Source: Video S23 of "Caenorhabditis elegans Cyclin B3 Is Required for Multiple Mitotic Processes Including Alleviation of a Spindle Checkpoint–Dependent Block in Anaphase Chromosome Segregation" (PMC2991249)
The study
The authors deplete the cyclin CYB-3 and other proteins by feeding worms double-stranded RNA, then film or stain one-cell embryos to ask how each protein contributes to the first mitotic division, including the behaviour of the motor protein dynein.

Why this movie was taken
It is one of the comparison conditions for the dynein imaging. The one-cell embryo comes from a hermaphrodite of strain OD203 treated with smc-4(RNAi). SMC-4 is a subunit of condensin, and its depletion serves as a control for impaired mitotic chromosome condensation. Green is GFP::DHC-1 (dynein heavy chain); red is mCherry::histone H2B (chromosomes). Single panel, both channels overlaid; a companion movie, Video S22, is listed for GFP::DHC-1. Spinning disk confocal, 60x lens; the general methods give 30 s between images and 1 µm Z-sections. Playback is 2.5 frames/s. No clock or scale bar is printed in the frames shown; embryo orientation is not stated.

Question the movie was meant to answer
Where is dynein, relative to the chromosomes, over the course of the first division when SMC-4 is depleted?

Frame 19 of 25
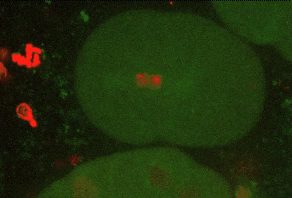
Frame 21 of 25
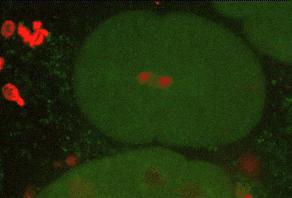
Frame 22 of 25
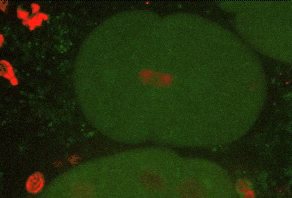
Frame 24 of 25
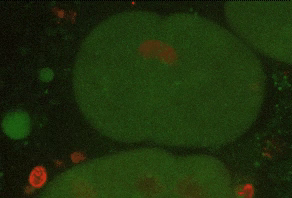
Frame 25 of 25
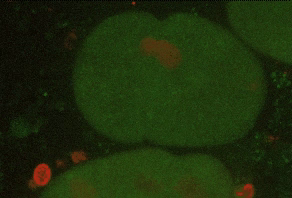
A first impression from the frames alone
Unsegregated chromatin leaves the spindle line and moves toward one furrow flank. The frames show the bridged mCherry::H2B body shifting sideways by several percent of embryo length per frame and tilting, ending near the deeper notch. The faint posterior dynein focus, probably the pole, stays near the old axis in frames 22-24. Condensin loss predicts bridging but not off-axis travel. The chromatin may lose its kinetochore-microtubule hold at mitotic exit and then ride furrow-directed cytoplasmic flow. Alternatively, an aster could pull on the re-forming nucleus, or the furrow could draw the bridge. A late spindle swing out of plane is still possible.

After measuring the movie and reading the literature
Unseparated chromosomes drift sideways late in division
In one of three filmed worm embryos lacking a chromosome-packing protein, the two sets of chromosomes stayed joined and, as they re-formed nuclei, slid about a fifth of the embryo's width sideways; why is unknown.

What drives the movement is untested: flow and septum measurements were uninformative, and no furrow block, tubulin marker or Z-stack exists for this embryo. What follows is an observation in 1 of 3 smc-4(RNAi) embryos.

The sister chromatin masses stay linked through anaphase, lying on the line between two faint dynein foci, the probable spindle poles. Over the last three intervals the linked body decondenses and leaves that line. Its centre climbs from y = 77 to 51 px, about 20% of embryo width and nearly all within a minute, while the outline moves at most 0.4 px per step. The green-only twin movie shows a dynein-excluding void at the new position, so the body is probably already a nucleus.

Stage drift does not account for this, and refocus is unlikely: the neighbour's nuclei keep their pattern, and red leaves the old site as it appears at the new one. But debris at the left and the upper-right neighbour do change around frames 20-23. The poles are the weak point. The foci are close to null-box level in the last frames, and the left one moves 13 px the other way, so the 30 px offset overstates chromatin travel and leaves rotation open. The drift is secure relative to the embryo, less so relative to the poles.

It does not repeat in 2 of 2 other smc-4 embryos. In S13 the bridge stays between the cells, with a 10-12 px offset as one centrosome moves. In S19 it stays at 0.42-0.51 of embryo width. Controls were only viewed: S5 shows separated nuclei near their asters; S21 ends too early. The drift cannot be called a consequence of SMC-4 loss.

I favour passive displacement of a mass released at mitotic exit, at 40%. The first reader's 'furrow-directed flow' is not shown: the lower notch was deeper when furrowing began, so a push fits as well. Rotation or swing (25%) and aster pull (20%) remain open.

The passages read do not report the drift. Figure 5C's row for this condition ends at 5:00, by my matching just before it; Figure 3C's smc-4 bridge is on line, while a cyb-3;mdf-1 panel shows two close nuclei to one side. Bridges after condensin loss are known; only the sideways travel is left as new, and the most relevant paper could not be opened. Real, but a single case of modest interest.

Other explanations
1. Rotation of contents or spindle about the long axis, or a swing out of plane, 25%. For: zygote rotation is described in work cited by PMC6803361; poles near the axis would hardly move; the left focus moves opposite to the chromatin; the polar body leaves view at frame 19. Against: poles and chromatin share one plane and line in frames 19-22 and chromatin is still seen later. The cortical fiducial at (253,86) is steady but near the axis, so insensitive to roll. Needs Z-stacks; not testable.
2. Aster or microtubule pull on the re-forming nucleus, 20%. For: nuclei normally lie by their asters (S5). Against: the body moves away from both faint foci. Needs a tubulin marker in this embryo; not testable.
3. Refocus or drift artefact, 10%. Against: outline, neighbour nuclei, old/new site. For: debris and upper-right correlations drop around frames 20-23.
4. Other, including mounting pressure, 5%.

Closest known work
Nearest opened: PMC8714079 (keyword passages). Same: condensin (hcp-6) depletion in the same zygote gives anaphase bridges and slightly premature pole separation. Left as new: only the late sideways travel of the joined body, in 1 of 3 embryos.
PMC12013513 (opened): one-sided ring ingression in the zygote; no chromatin displacement in the passages found.
PMC6803361 (opened): rotational flow in compressed zygotes and cited whole-embryo rotation; no unsegregated chromatin in the passages found.
Bembenek 2013 (PMC3712122), on condensin, midzone and cytokinesis failure from bridges, may already describe this; it is not in the open collection, so unread.

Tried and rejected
Stage drift: rejected. Refocus: unlikely, not excluded. Septum search with green line profiles: nothing resolved, no positive control, so it does not count against a septum. Block-matching flow: unreliable, no positive control. First pole detector caught the embryo edge and was replaced. A general smc-4 effect: not supported, 0 of 2 other embryos.

